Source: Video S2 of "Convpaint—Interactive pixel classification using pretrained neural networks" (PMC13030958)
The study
The authors present Convpaint, a napari plugin that segments images from a few hand-drawn scribbles using pretrained neural networks, and show it in example analysis workflows.

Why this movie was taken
It illustrates the time-lapse workflow. A monolayer of MDCK epithelial cells stably expresses GCaMP6S, a genetically encoded sensor of intracellular calcium. The display is greyscale and looks inverted (darker would then mean more signal), but the paper does not say so. In the workflow, nuclei are segmented with Convpaint, split into single cells and measured with napari-assistant, then analysed with ARCOS, software that looks for activity correlated in space and time. Coloured overlays are added by software, not fluorescence; under the on-screen label "collective event detection with ARCOS", they mark groups of cells assigned to one event. Title cards and text labels cover parts of some frames. No treatment is mentioned. Frame interval and scale are not given for the movie.

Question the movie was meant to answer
Can calcium activity be followed cell by cell across the monolayer, and is any of it shared between neighbouring cells, where and when?

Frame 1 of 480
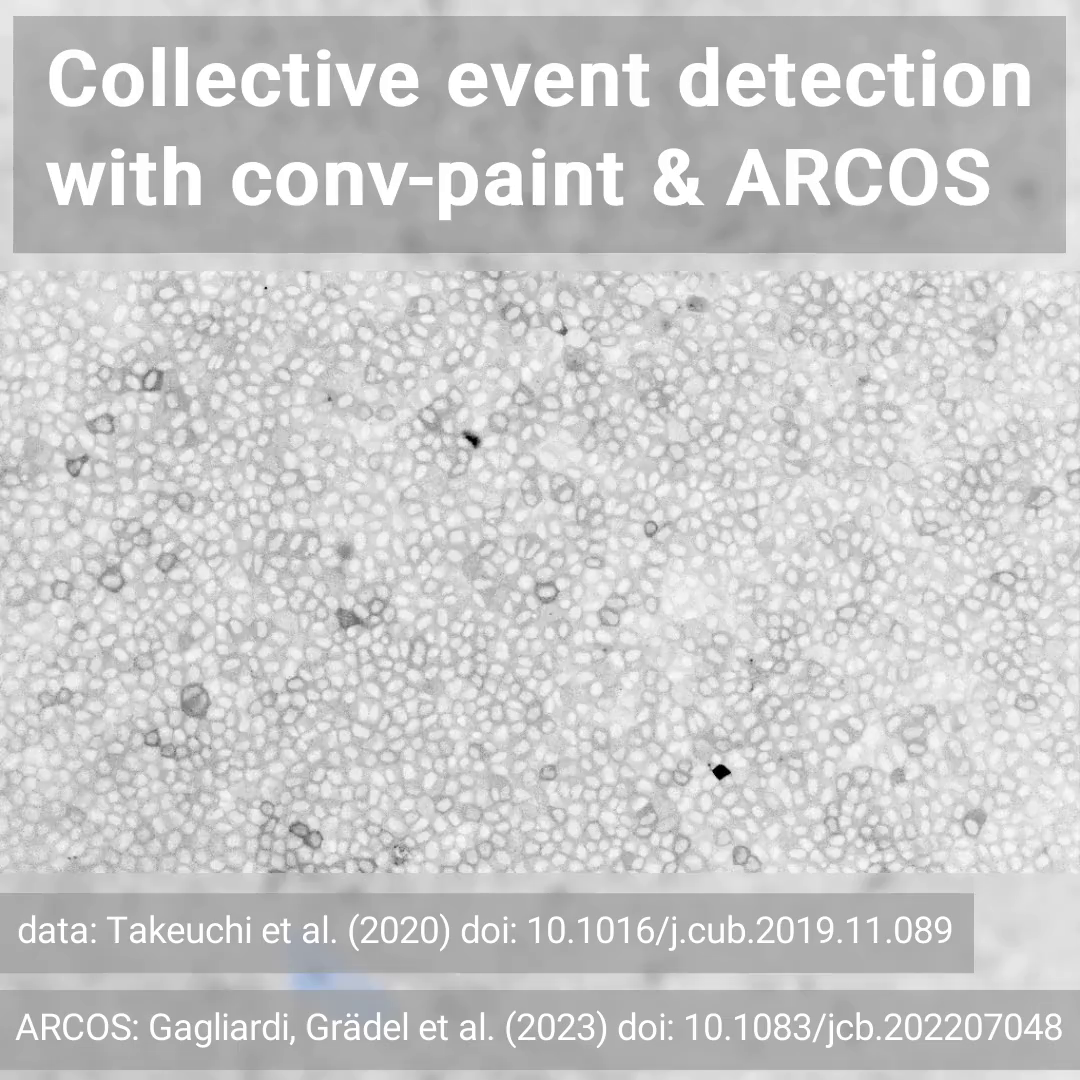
This is a confluent sheet of MDCK kidney epithelial cells, packed side by side and carrying the calcium sensor GCaMP6S. GCaMP6S fluoresces more when calcium binds its calmodulin domain. It sits mainly in the cytoplasm, so each nucleus stands out as a pale oval inside a thin darker rim, if the greyscale is inverted as it appears.

Resting epithelial cells keep cytosolic calcium near 100 nM by pumping it out or into the ER. In other work, release through IP3 receptors can pass to neighbours through gap junctions, and mechanical pull can open calcium channels. Takeuchi et al. tied such waves to extrusion: a wave starting in an oncogene-transformed cell promotes that cell's removal, through IP3 receptors, gap junctions and the channel TRPC1 (summarised in PMC12153901). The analysis will ask whether rises here are isolated or shared between neighbours.

At this moment the sheet is mostly quiet, with low signal in the great majority of cells and no broad patch of neighbours raised together. Scattered single cells and small clusters have darker rims, from higher calcium or simply more sensor; one frame cannot separate these. Two compact, intensely dark bodies, one angular and about the size of a cell, could be cells with very high calcium, or dying or extruding cells. Whether their neighbours respond remains to be seen.

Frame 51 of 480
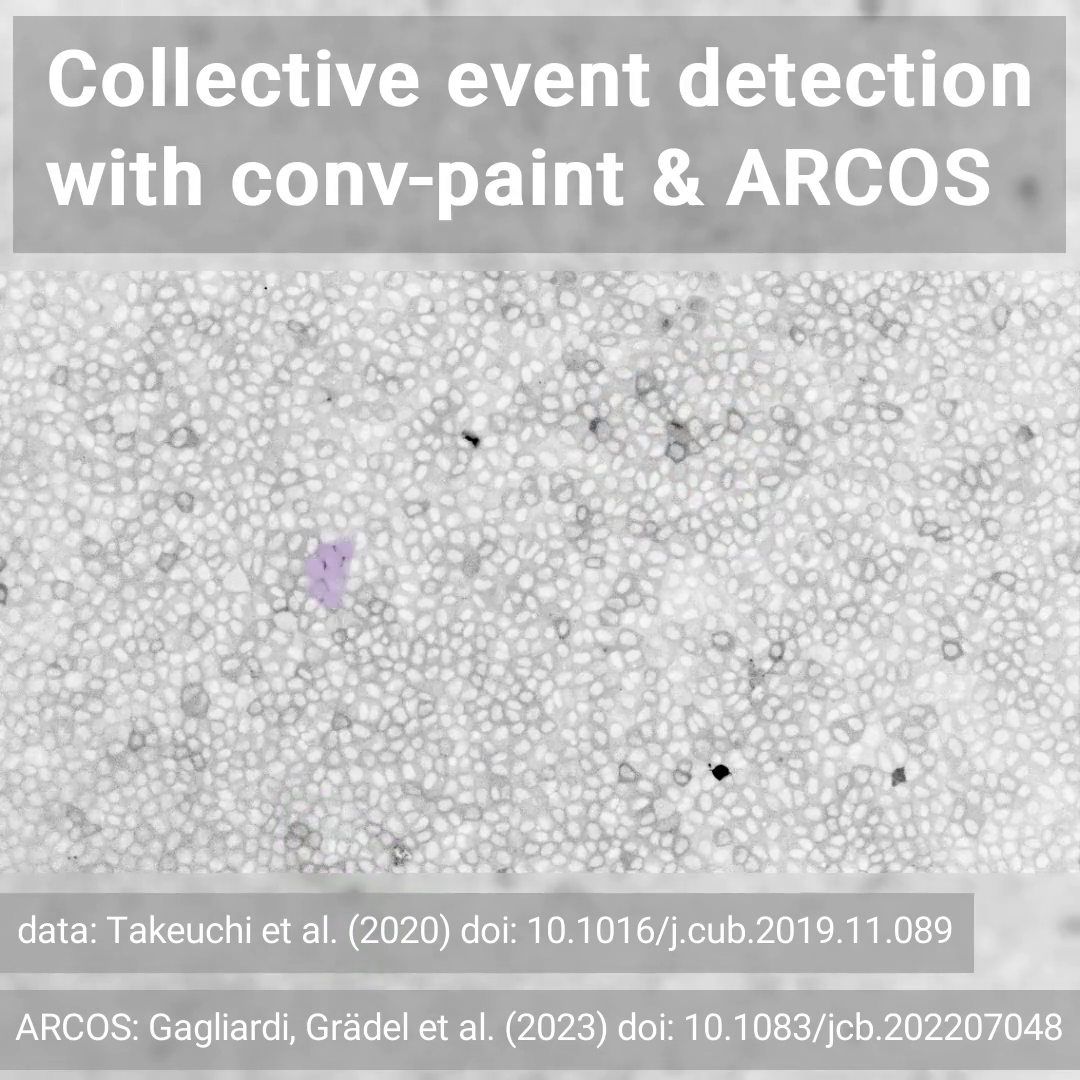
The sheet has fired and cleared two shared calcium waves. Early in the interval a handful of neighbours darken together, and the group marked by ARCOS then grows outward over several frames to well over a hundred cells in a roughly round patch. That supports the inverted display and shows a wave spreading from a focus. The patch then clears, leaving one compact dark cell near its middle, where a faintly raised cell sat beforehand.

A round response with a persistent centre fits the extrusion-linked waves of Takeuchi et al., with calcium probably relayed through gap junctions and mechanical pull, then pumped away. Extrusion itself is not visible.

Later a second, smaller round wave spreads from a few strongly dark cells elsewhere to several dozen neighbours, then shrinks back to its centre, now only a few grey cells. Other brief events involve small clusters without an obvious source cell. The two original dark bodies barely change and raise no lasting response around them, so they are more likely dead cells or debris than signalling cells.

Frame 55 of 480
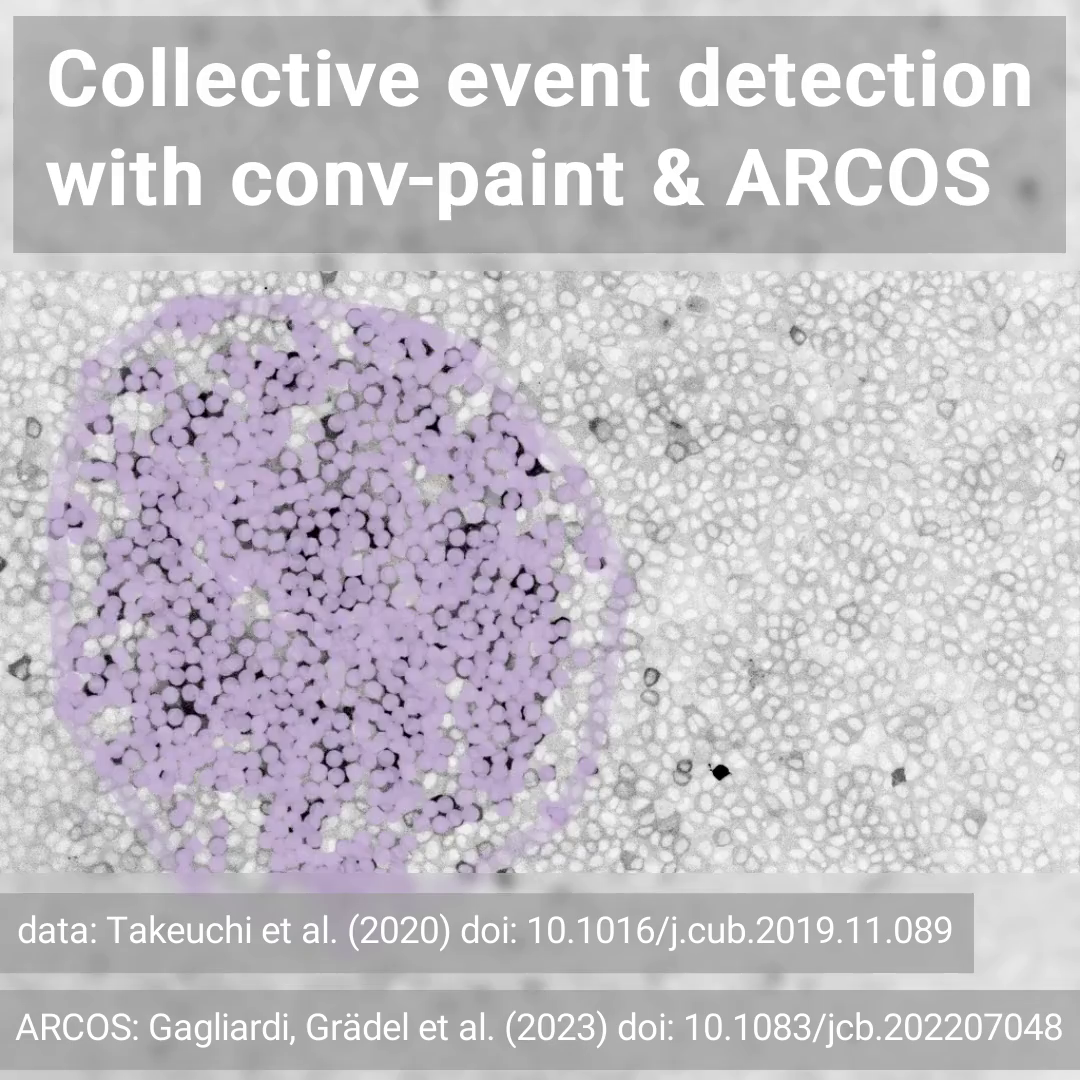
The monolayer is now carrying another, larger calcium wave. It begins in a small marked cluster, the one marked last time, whose own GCaMP6S signal lies under the overlay. From there it spreads outward on all sides and recruits several hundred cells, so that cluster was the start of this wave rather than a separate brief event.

Spread is fastest in the first step, then the front slows. That fits a messenger such as IP3 or ATP being diluted as it moves outward, although weakening mechanical pull could look similar. GCaMP6S signal at the centre was intense early and is now fading while cells farther out remain high, so the first cells to respond are probably already clearing calcium.

Near the edge, pale unrecruited cells sit among responders, suggesting cells differ in sensitivity when the stimulus is weak. The distant sheet stays quiet. The shape fits an extrusion-linked wave, but no extruding cell is visible under the overlay.

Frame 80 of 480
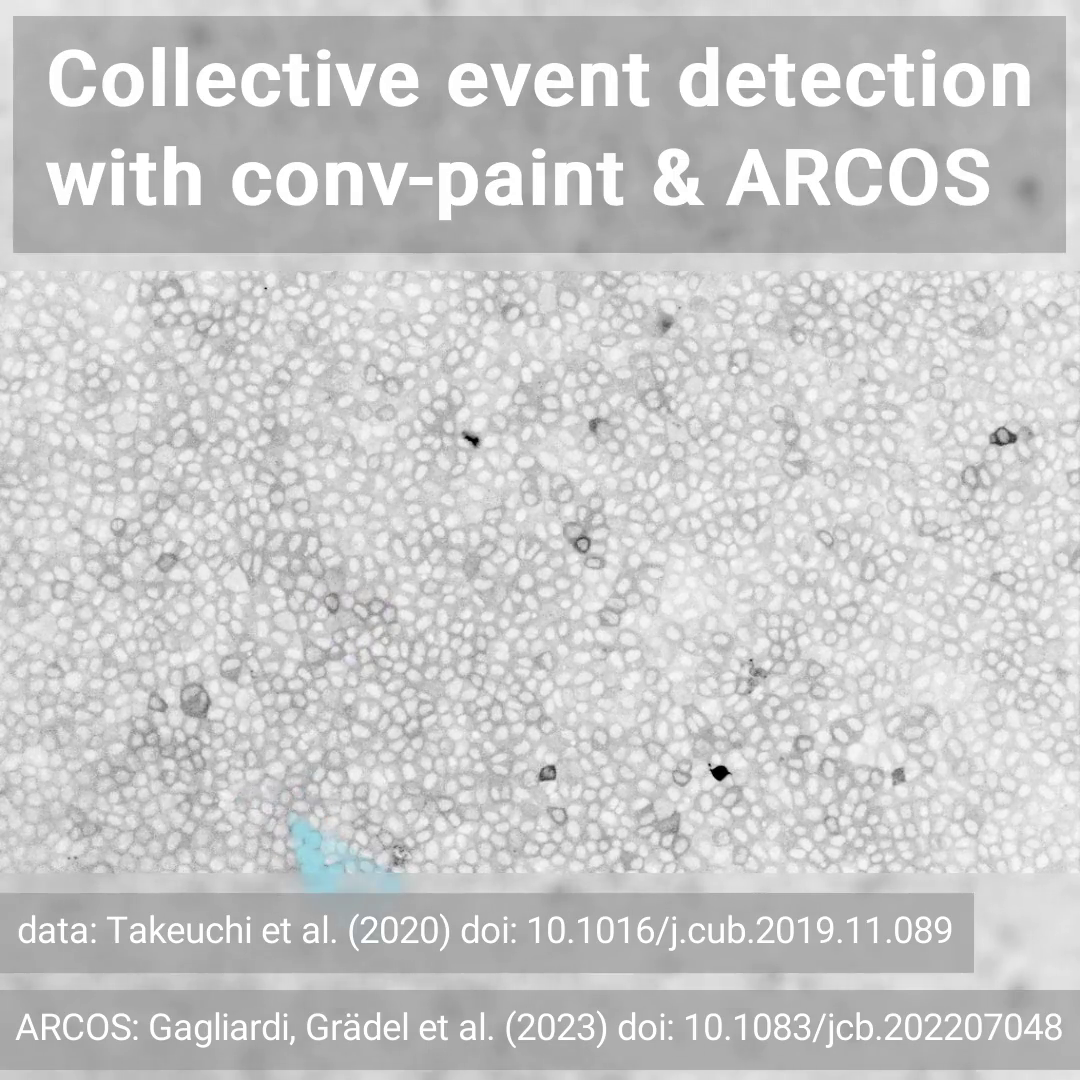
The monolayer clears most of its large calcium wave, and cells around the origin recover last. Almost all the several hundred responders drop back early in the interval, leaving a central patch and scattered rim clusters. The rim then clears, while the centre shrinks over several steps to a few faintly raised cells. The strong peak of the first responders fades early, but a weaker rise persists around them. The source region probably received the strongest stimulus, prolonging IP3-driven release or calcium entry, although a second rise there is possible under the overlay. Extrusion is still not visible.

The tail of the event joins this centre to cells at the lower border across quiet cells, and the border later gets its own small event. It may be a separate focus, though GCaMP6S there is barely raised. Another small group fires and resets beside the persistent dark body in the lower half of the sheet, outside the wave.

One cell outside the wave brightens in GCaMP6S, dims, then brightens again without a clear wave around it, so strong single-cell rises need not spread.

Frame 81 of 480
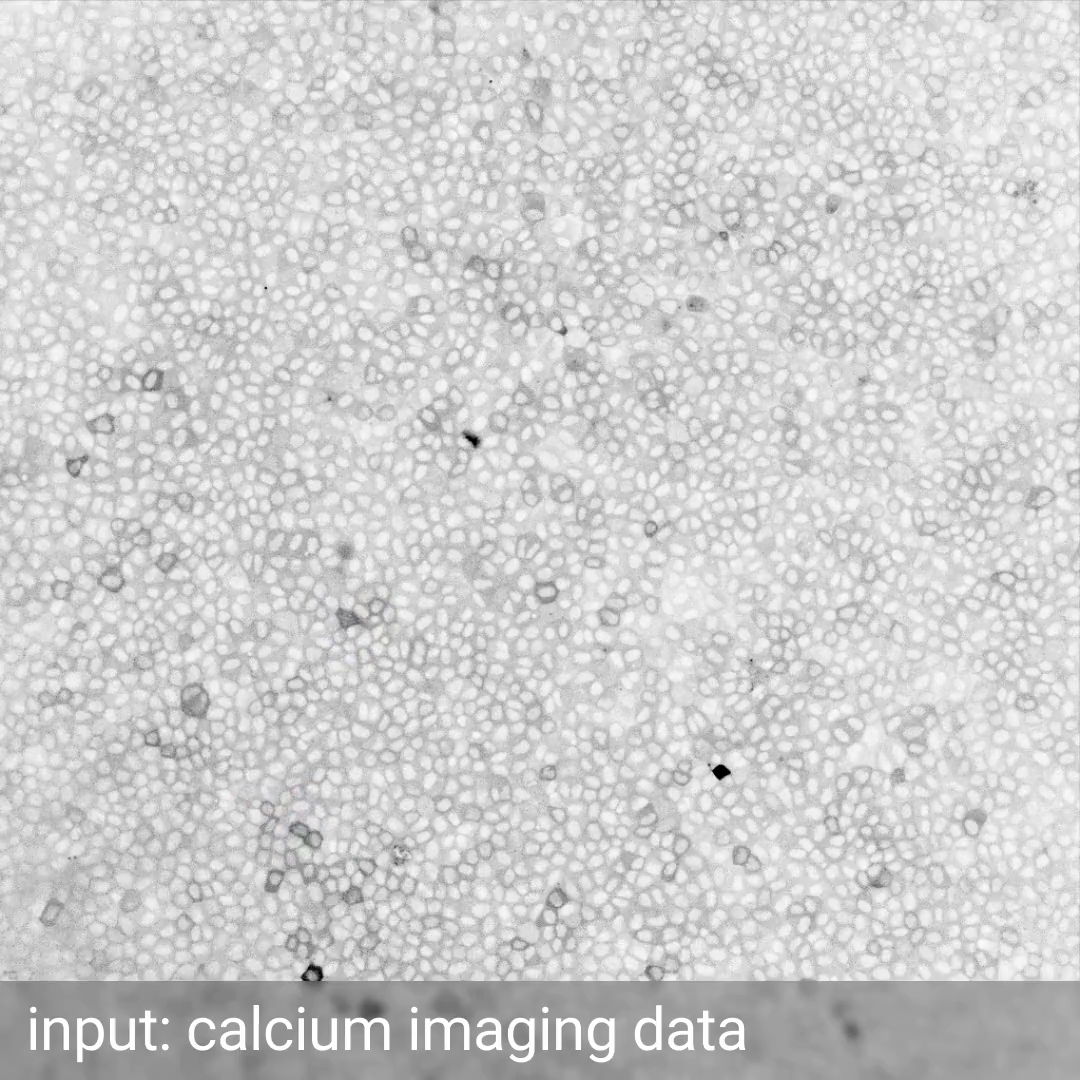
The monolayer is mostly at resting calcium, but the movie has cut to the raw input recording and gone back to its start. The visible cells match the opening frame, so differences from the last frame run from the end of the recording to its beginning and are not one step of calcium dynamics.

The comparison still separates lasting from transient signal. The two intensely dark bodies keep their places while GCaMP6S signal in other cells comes and goes, which strengthens the dead-cell or debris reading. One large, evenly grey cell also looks much the same at both times, so it probably holds more sensor or has chronically raised calcium. Several strongly rimmed single cells at the end are near baseline at the start, and different cells are raised, as expected for brief, asynchronous calcium spikes.

Near the lower border, previously hidden by labels, one cell has very strong GCaMP6S signal, with moderately raised cells scattered nearby. This could be a local focus, but a single moment cannot show spread, and no broad wave is present.

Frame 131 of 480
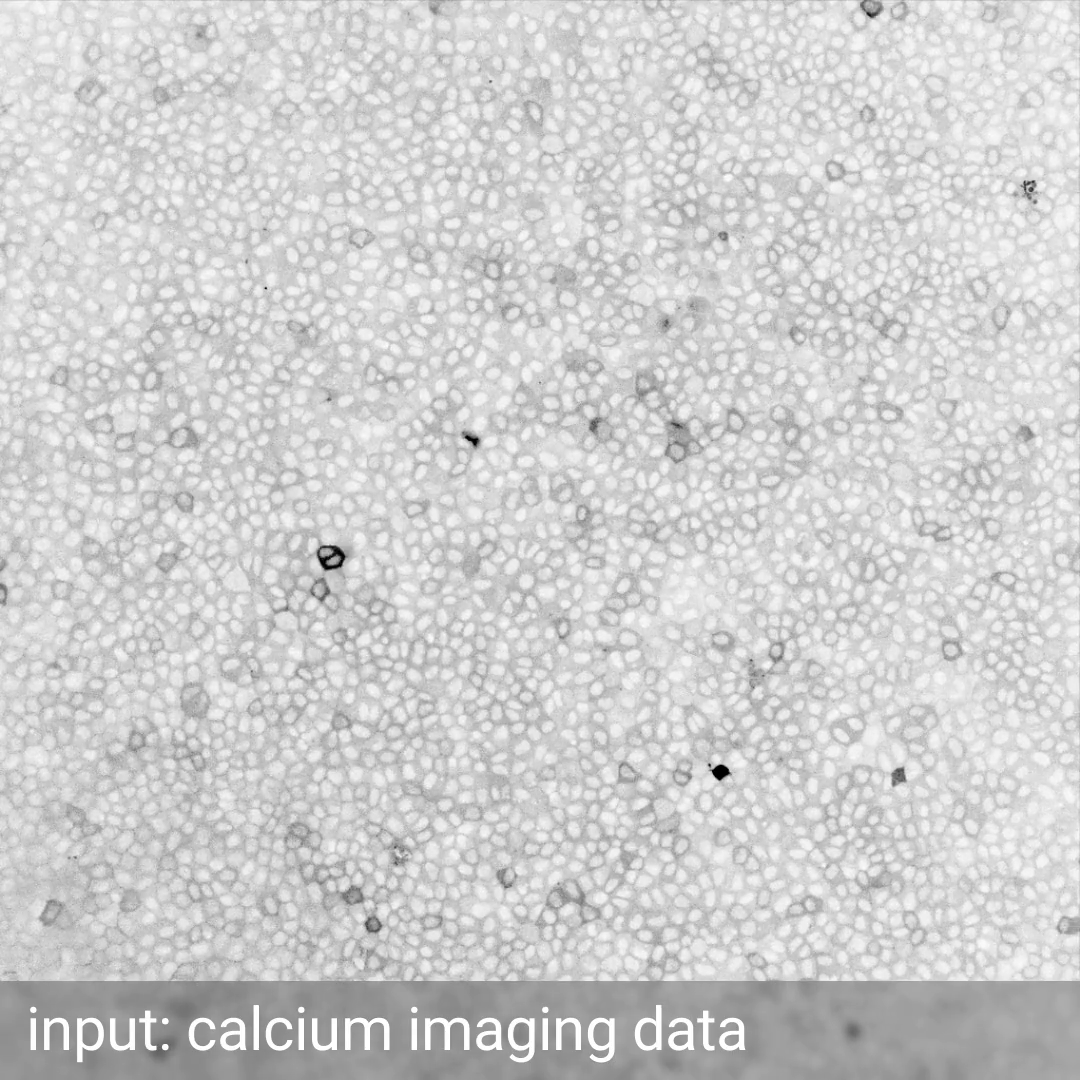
The monolayer fires and clears two round, multicellular calcium waves, with smaller local events around them. The first starts in about nine cells and spreads over some six steps to about 180 neighbours, roughly eight cell widths out, then drops back, leaving one compact cell near the middle. That cell was already faintly raised and without a pale nucleus beforehand. It peaks as a solid dark body and dims slowly, still above its starting level now. A shrinking or dying cell that triggered its neighbours would fit, though extrusion itself is not seen. The sequence closely matches the first ARCOS event, so this is the same wave as raw data.

A pale island among the responders was already pale before the wave, so those cells may carry too little sensor to report calcium rather than being unresponsive.

The second wave recruits about 60 cells in a smaller disc elsewhere and fades from the edge to two or three central cells. Between the two, clusters of roughly fifteen to thirty cells fire briefly in other places, so shared events come in a wide range of sizes. A strong cell at the lower border flickers and fades without a broad wave. At the very end two adjoining cells jump from baseline to strong signal within one step.

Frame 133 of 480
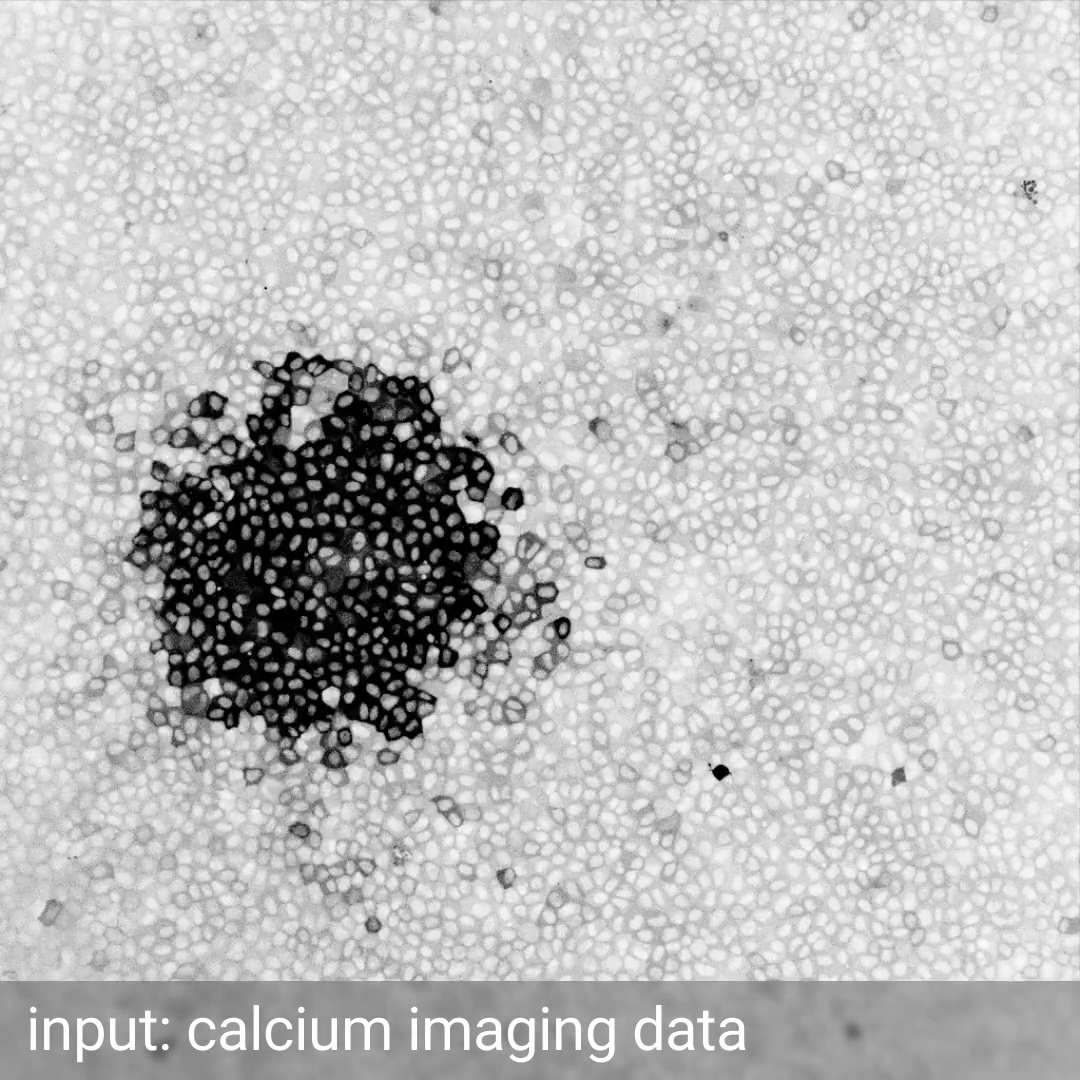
The monolayer launches a large calcium wave from the two adjoining, strongly raised cells of the last note. A nearly round patch of about 200 responders appears centred on the pair within one step, then doubles to about 400 as the front gains much less distance in the next. This matches the largest ARCOS event, in which the overlay hid the pair's strength. The pair's two nuclei lie side by side within one rounded outline, like sister cells or one cell with two nuclei.

Slowing on all sides fits a messenger diluted as it spreads, whether IP3 through gap junctions, extracellular ATP or fading mechanical pull. The ragged edge, with raised cells beyond paler ones, argues against strict cell-to-cell relay alone, though some may be spontaneous spikes.

One large cell stays pale when its neighbours first respond, then darkens a step later, so it carries sensor and probably responds late or weakly. A cell beside the origin is already dimmer, while most responders remain high. The pair's division or extrusion is not visible.

